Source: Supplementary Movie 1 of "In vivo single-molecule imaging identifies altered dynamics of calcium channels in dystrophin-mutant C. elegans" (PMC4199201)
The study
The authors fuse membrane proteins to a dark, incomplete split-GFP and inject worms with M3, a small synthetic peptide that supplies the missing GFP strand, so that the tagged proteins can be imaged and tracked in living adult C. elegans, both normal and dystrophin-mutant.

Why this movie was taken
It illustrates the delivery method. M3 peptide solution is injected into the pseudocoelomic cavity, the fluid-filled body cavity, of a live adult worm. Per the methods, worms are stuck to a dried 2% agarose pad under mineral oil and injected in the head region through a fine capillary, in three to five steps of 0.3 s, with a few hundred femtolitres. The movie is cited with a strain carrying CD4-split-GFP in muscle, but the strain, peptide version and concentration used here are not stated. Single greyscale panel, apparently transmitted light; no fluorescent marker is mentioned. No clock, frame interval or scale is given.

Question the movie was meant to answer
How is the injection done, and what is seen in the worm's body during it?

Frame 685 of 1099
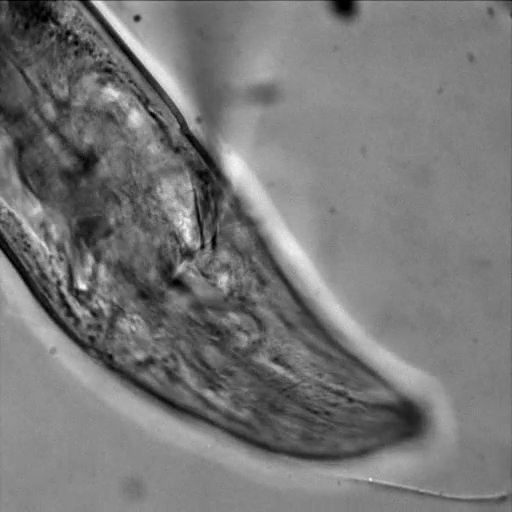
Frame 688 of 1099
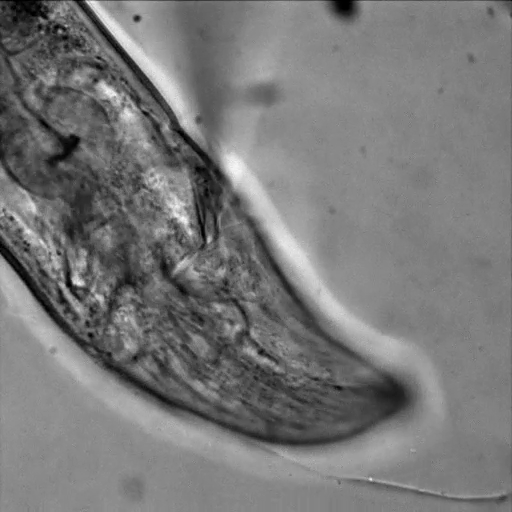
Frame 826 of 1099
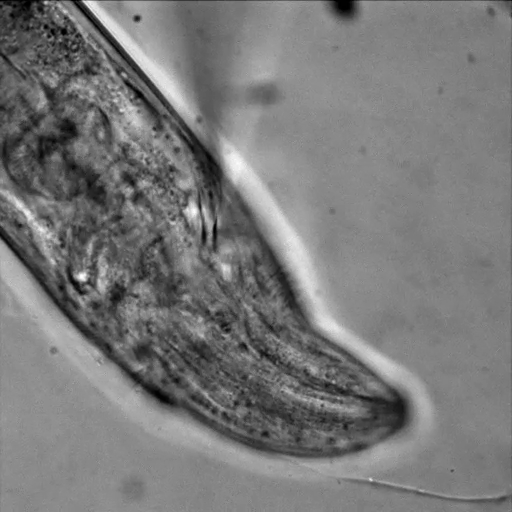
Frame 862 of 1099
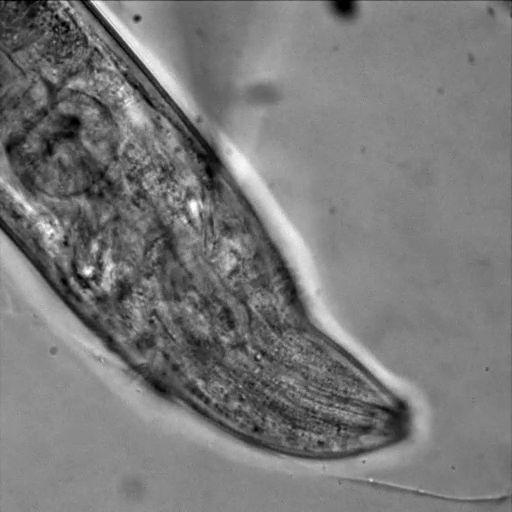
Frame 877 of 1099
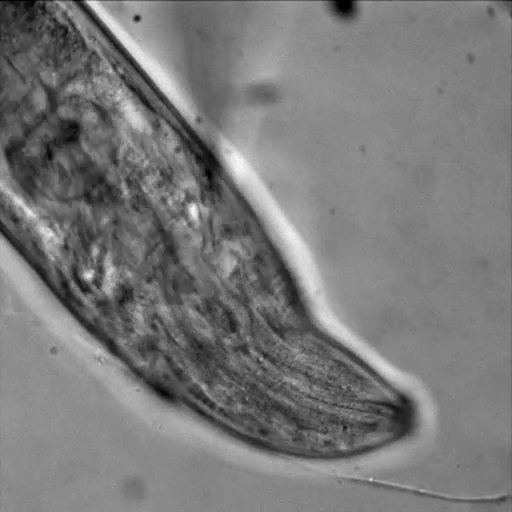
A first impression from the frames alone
Possible two-stage puncture: the cuticle gives way first, an inner sheet much later. Seen: the outer dent collapses at about 675-685 and straight capillary walls appear inside the outline, yet three later pulse-like shoves (about 804-876) move the whole head without visible flow. By 942-1015 several fine lines, more than the two capillary walls, converge on the tip. Streaming begins only at about 992. Inference: the tip passed the cuticle but stayed tented in a stretched inner layer (hypodermis, muscle or basal lamina), so pressure lifted tissue until that layer tore or separated. This would explain the 'failed' pulses without a blocked tip, and would mean that loss of the dent does not prove the cavity is open. A clogged capillary remains a strong alternative.

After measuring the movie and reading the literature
Early head shoves come with needle jumps
In one film of a worm being injected, all three early shoves of the head coincide with a jump of the glass needle to the same place and back, so they are not good evidence that pressure was lifting an unbroken inner layer; whether the body wall was pierced in two stages cannot be told.

What this film cannot test comes first. There is no pressure or manipulator record, no dye and no layer marker. It cannot show which layer was pierced, whether fluid left the tip during the early shoves, or what drove the needle. It is one worm, and the one other movie opened shows no injection.

The first reader saw the dent collapse, then three shoves without flow, and proposed that pressure was lifting a stretched inner layer. The collapse is real: dent intact at 675, gone by 679-681 with the capillary inside. The shoves are real too. In 3 of 3, head and bulb part by at most 1.4 px per step, against peaks of 2.5-15.8 px in the four later flow pulses.

But in 3 of 3 the needle moves as well. The shaft outside the worm shifts 1.9, 2.2 and 2.8 px at onset and comes back at offset, more than in 4 of 4 flow onsets (0.1-1.0 px). The capillary looks the same in all three plateaus (r 0.91-0.94), while tissue windows do not match. The shove grows with how far the needle's image had receded beforehand. Inference: timed jabs to a set limit, as described for a FemtoJet with a motorised manipulator. The source paper gives 0.3 s steps and, for the terms searched, names no manipulator.

Some measurements go against this. At 763 the shaft shifts as much but the worm barely moves; that fits a needle already at its limit, but also recoil of the holder. Rigid motion fits the shaft poorly in the third shove. The glass end moves little in the plane, so much of the jump may be vertical or focal. A looser shaft window did not set shove 1 apart from flow pulses. I put needle motion as main cause at 0.8, and the automatic mode at 0.5.

Flow begins weakly at 959-963, earlier than the reader's 992, and strongly at 993, 1035 and 1075, all after the last withdrawal at 877. A tip pressed into tissue, a clog, or no ejection could each explain the delay.

A weak form of the reader's idea survives. A dark strand joins the tip to the near flank from about 895 and is lost around 993-1009, as strong flow starts; by eye it also fades in the weak pulse at 959-967 and returns. It may be an inner layer, a crease or fibres passing through focus. So the 'pressure lifted a tented sheet' account is not supported, and a two-stage puncture is neither shown nor excluded. The lesson is technical: track the shaft before reading head motion as pressure.

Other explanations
1. Inner layer tented after the cuticle gives way. For: crease-like line at the tip 681-731; strand lost as strong flow starts. Against: 3 of 3 shoves used as evidence include needle motion; weak outflow at 959-963 precedes the strand's final loss; strand and crease are seen in moving focus and no layer is identified. 0.18.
2. Clog clearing later. For: no parting in 3 shoves, weak at 959, strong from 993. Against: a clog alone does not move shaft and worm. As an addition: 0.3.
3. Tip pressed into tissue, freed by withdrawal. For: all flow follows the last withdrawal at 877. Against: an 80-frame delay to 959. As an addition: 0.4. Rivals 1-3 may combine with the jab.
4. Pressure recoil of the capillary holder or tubing. For: shaft shift at 763 with little shove; small shaft shifts in some flow pulses. Against: 4 of 4 visible flow onsets move the shaft less; plateau position is constant though the rest position changes. 0.15.
5. Focus jump alone. For: focus does change and rigid shift fits poorly in shove 3. Against: non-uniform worm displacement up to 11 px. 0.05.
6. Muscle contraction. Against: square, timed steps with shaft motion. 0.02.

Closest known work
Nearest opened: PMC10034491 (in part), semi-automatic injection of cultured cells with InjectMan NI2 and FemtoJet: needle moves axially to a set limit, ejects for a set time, returns. Same: timed out-and-back motion. Differs: cells, not a worm; our manipulator is unknown. Left as new: only that this worm film contains three such jumps that can be misread as pressure, which is technical.
PMC13067155 (in part): peptide injection in C. elegans; fine tips clog easily. PMC9840533 (in part): worm injection, clogging and resistance to penetration. PMC7143065 (in part): penetration, then separate pressure pulses. No two-stage worm puncture in the passages read.
PMC9659053 (search entry only): oocyte membrane stretch and rupture.

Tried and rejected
Whole-frame differences cannot separate needle motion from flow. Capillary-window registration in shove 3 gave unreliable values of (11,15) on and (11,-30) off, because focus differs. Shaft shifts of checks used a window reaching near the worm's edge and did not separate shove 1 from flow pulses; a cleaner window did. Lumen-end tracking fails after about 957 and was not used there. The strand-contrast measure does not register the fading at 959-967; that is by eye only. The extra lines as mere capillary walls: rejected, because the strand leaves the tip at an angle to both walls. Searches in checks returned no staged puncture of a worm.

